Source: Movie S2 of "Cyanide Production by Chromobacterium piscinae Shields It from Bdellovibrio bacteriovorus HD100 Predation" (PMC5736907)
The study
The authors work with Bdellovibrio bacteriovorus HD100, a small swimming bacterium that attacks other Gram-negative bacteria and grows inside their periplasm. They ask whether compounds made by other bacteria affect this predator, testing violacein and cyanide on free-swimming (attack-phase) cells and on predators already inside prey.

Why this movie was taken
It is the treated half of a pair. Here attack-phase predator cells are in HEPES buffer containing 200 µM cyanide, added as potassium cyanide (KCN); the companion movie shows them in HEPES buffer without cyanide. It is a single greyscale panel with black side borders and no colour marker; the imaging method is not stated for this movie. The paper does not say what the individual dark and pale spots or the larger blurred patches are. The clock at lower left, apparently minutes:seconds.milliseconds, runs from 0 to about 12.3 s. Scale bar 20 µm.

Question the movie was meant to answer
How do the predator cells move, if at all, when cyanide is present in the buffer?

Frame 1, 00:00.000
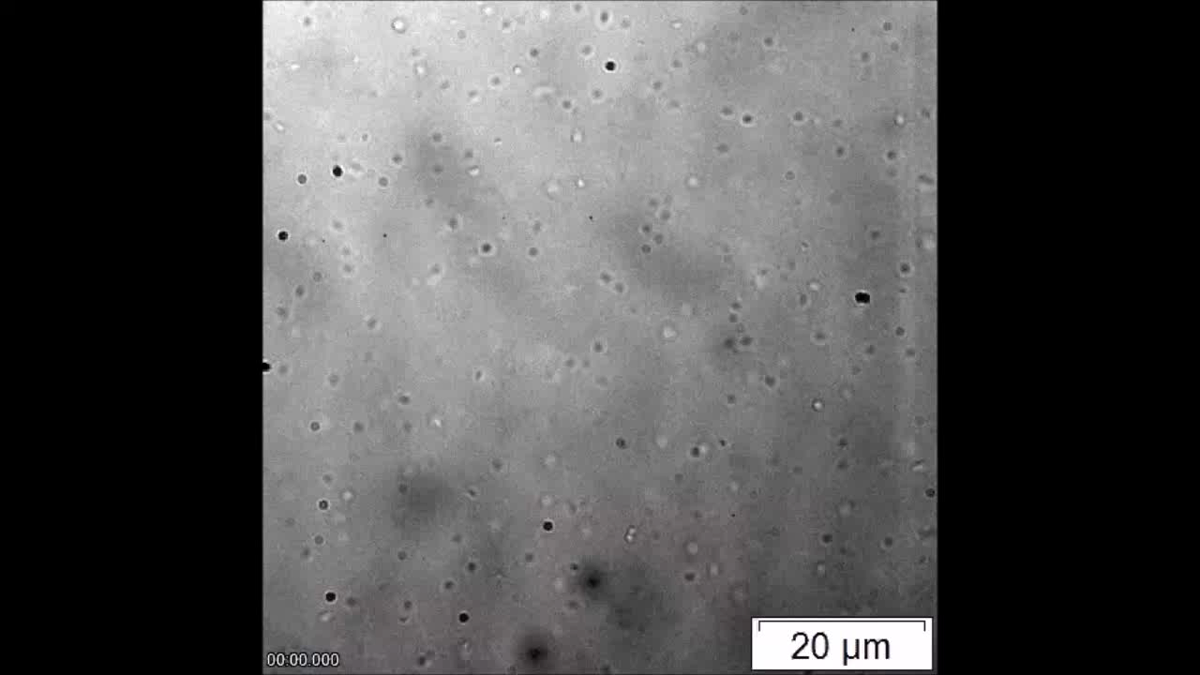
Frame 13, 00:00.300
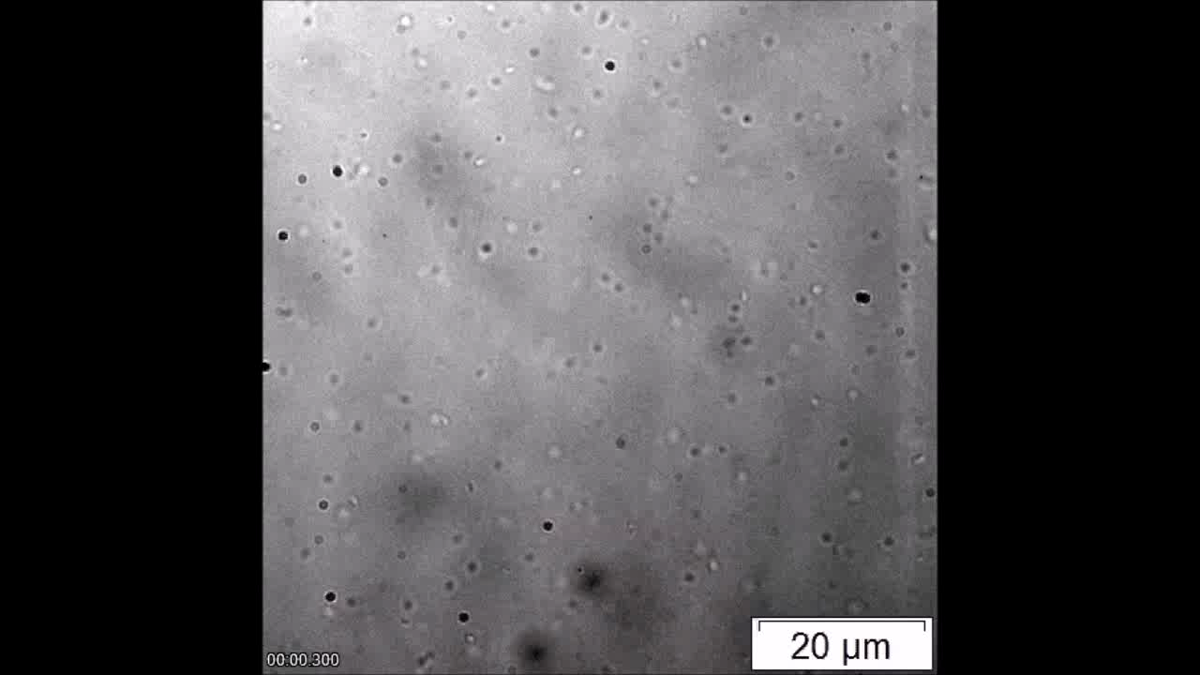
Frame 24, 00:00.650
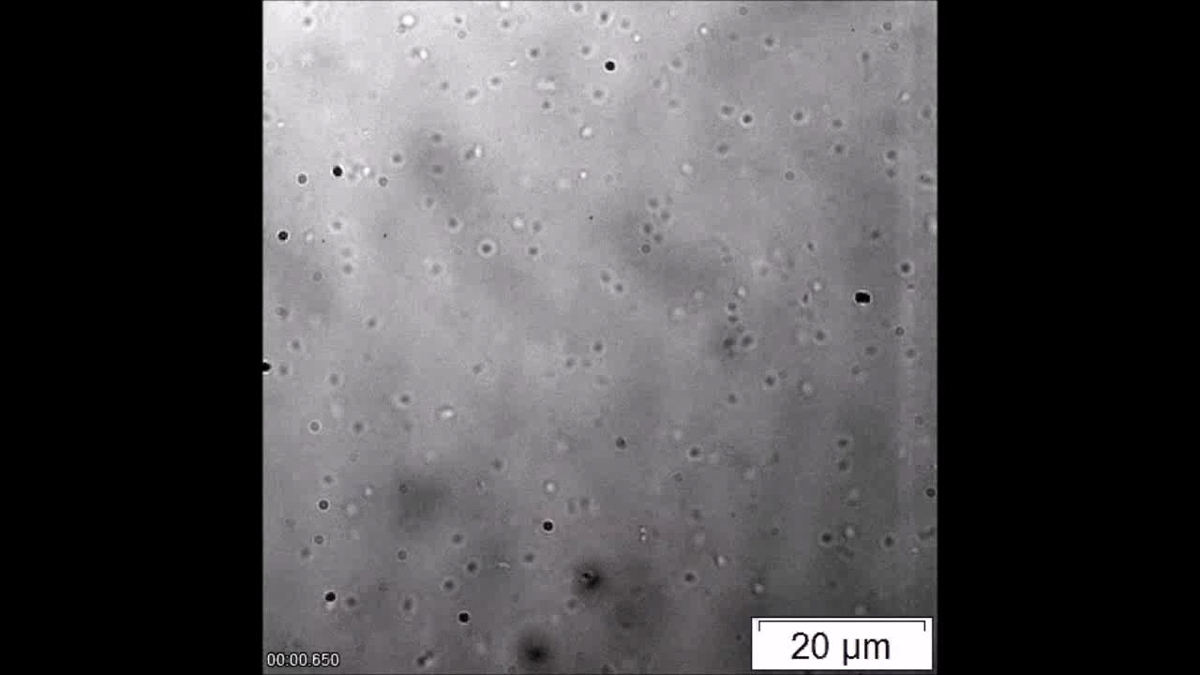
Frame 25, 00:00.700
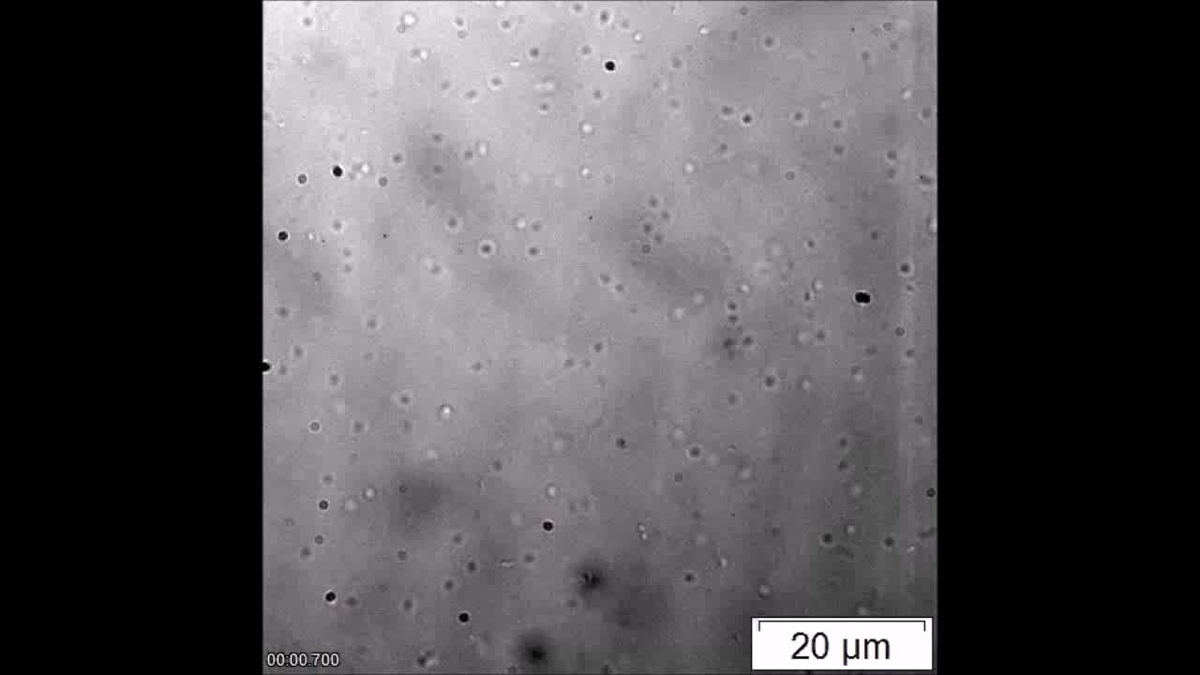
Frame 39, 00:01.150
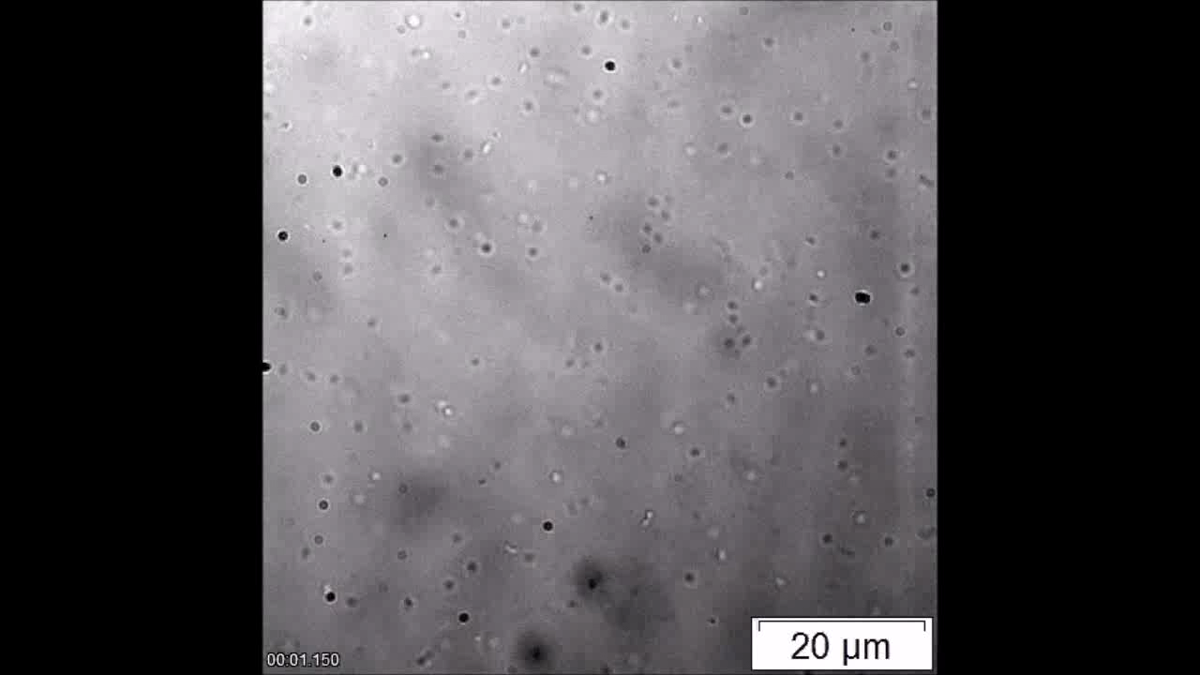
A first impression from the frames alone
Cyanide leaves rare cells running at an almost common pace, in on/off bouts, rather than slowing every cell. Seen and measured in the notes: four cells run at about 9-11 µm/s while nearly all the others show no thrust above drift and Brownian scatter. The bottom cell runs, almost stops, then runs again at a similar pace. Runs occur both early and late in the 12 s, so they are not simply dying out. Established: partial loss of proton motive force usually slows flagellar motors in a graded way, so uniform inhibition should give many slow swimmers. Inference: individual cells may cross an energy threshold, switch briefly on and off, or belong to a minority with a less cyanide-sensitive oxidase or more stored energy. The similar speed of all four and the restart of one are not explained by a simple 'cyanide stops swimming' account. Four cells are few, and swimmers slower than about 5 µm/s would be hidden in the drift.

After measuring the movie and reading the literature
In cyanide, nearly all predators stop swimming
In this one 12-second film of Bdellovibrio in cyanide, 4 clear tracks (perhaps 5) swim at about 8 to 12 µm/s while the other few hundred tracked spots only drift and jiggle; the rare swimmers are real, but their similar pace and their stops and starts are not shown to be caused by cyanide.

First, what could not be tested: there is one cyanide movie, so no repeat; and no dose series, membrane-potential dye, protonophore or killed-cell control, so the cause is open. One test came out against the first reader: stops within runs are also present without cyanide.

Bdellovibrio swims with a flagellum powered by respiration, which cyanide blocks. The reader saw four runners among otherwise passive cells. They are there: 4 of 123 dark tracks of at least 1 s, and perhaps 1 of 264 pale ones, so about 1% of 387 tracks. Their median fast-window speeds are 7.9-12.0 µm/s, and each is an isolated spot followed by eye.

Are the others slow swimmers? Perpendicular to the drift their spread grows as diffusion should and successive velocities are uncorrelated; extra motion lies along the drift, as depth-dependent flow would give. Spots drawn into the images and moved at 4 µm/s or more were readily detected. So slowing of the whole population to a modest common speed is disfavoured. The separation is not perfectly clean: windows above 6 µm/s are still too frequent among non-runners, in 12 dark and 15 pale tracks, and a few percent at 2 µm/s or less would be missed.

The reader's further points are weaker. The shared pace is suggestive at most: four control swimmers are as alike in 4-9% of draws, and each runner's own speed varies threefold or more. Whether runners are slower than controls depends on the control threshold (P 0.015-0.39). Bouts are visible: one cell slows, turns and restarts; one seems to stop and drift passively; one seems to start from rest. But sustained slow phases occur in 7 of 27 isolated control runners and 1 of 3 cyanide ones, so cyanide-driven switching is not supported.

The paper reports mean speeds of 18.2 and 4.5 µm/s and plots no distribution in any of its four figures. Passive synthetic spots at 0.1 s appear to move at 4.55 µm/s, so the cyanide mean need not mean swimming. However, the same unselected measure gives 8.0-8.9 in the control, not 18.2, so the authors' method differed and the match may be chance.

The nearest opened work shows E. coli motors splitting into running and stopped under a protonophore. What is left as new is a small count from one field. A fair test is sparse cells, minutes long, several doses, a membrane-potential dye, and drift-corrected 1 s speeds.

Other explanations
(1) Ordinary pausing and turning in the few powered cells: favoured over cyanide-driven switching for the bouts (about 65%). For: 7 of 27 isolated controls have sustained slow phases, 21 of 27 a dip. Against: spot 27's passive drift lasts 2.55 s, but one control slow phase also lasted 2.5 s.
(2) Focus: part of why runs begin and end (27 and 252 change polarity, 382 fades in, 83 leaves the frame). Does not explain their speeds.
(3) Graded slowing of all cells: disfavoured. A common thrust would give persistent motion perpendicular to drift; none found. A few percent at 2 µm/s or less, or rarer faster cells, cannot be excluded.
(4) Cyanide-tolerant oxidase or stored energy in a minority (about 15%): untested.
(5) Uneven or recent exposure to cyanide (about 15%): untested; exposure time is not given in the passages read.
(6) Contaminating swimmers (about 5%): spot contrast 22-29 v 13.6-24.9 (10-99%) in control dark swimmers; cell 27 lies outside that range.
(7) Artefact: unlikely for the four; isolated spots followed by eye, repeats removed.

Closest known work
PMC5736907 (opened; source): same movie, same loss of motility as an average, and cites E. coli in cyanide losing speed and motile fraction (that E. coli paper not opened).
PMC8406135 (opened; nearest): E. coli in 50 µM CCCP splits into rotating and stopped motors. Same: minority or majority all-or-none under energetic attack. Different: protonophore, efflux-dependent, survivors near full speed, membrane potential measured.
PMC9973297 (opened): about 1 in 3 antibiotic-adapted E. coli keep swimming. Different stress.
Left as new: only the count for Bdellovibrio in cyanide (4-5 runners of 387 tracks, the rest passive). Seven searches returned no single-cell study of this; the search covers titles and abstracts only.
PMC11114223, PMC3691265, PMC9198570: seen as search abstracts, not opened.

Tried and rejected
Automatic transition counts in crowded tracks: identity swaps; replaced by isolated tracks. Uncorrected 'straight and over 5 µm/s' filter: caught drifting pale cells. My first report fitted D at 1 s and called the rest Brownian; D in fact rose with lag (pale 0.39 to 0.58, dark 0.36 to 0.66), unlike synthetic passive spots (0.47 to 0.36). A check shows the rise lies mainly along the drift. Its robust estimator agrees in direction (dark 0.44 to 0.90 along, 0.34 to 0.33 across). My first report's 'roughly half the normal pace' is withdrawn, as is the statement that the published average is probably mostly jiggle and drift. The track-level injection bypassed detection; a check repeats it in the images, with spots of one average pale appearance only, so power for dark spots is not directly tested. Pale b431 not accepted as a runner.

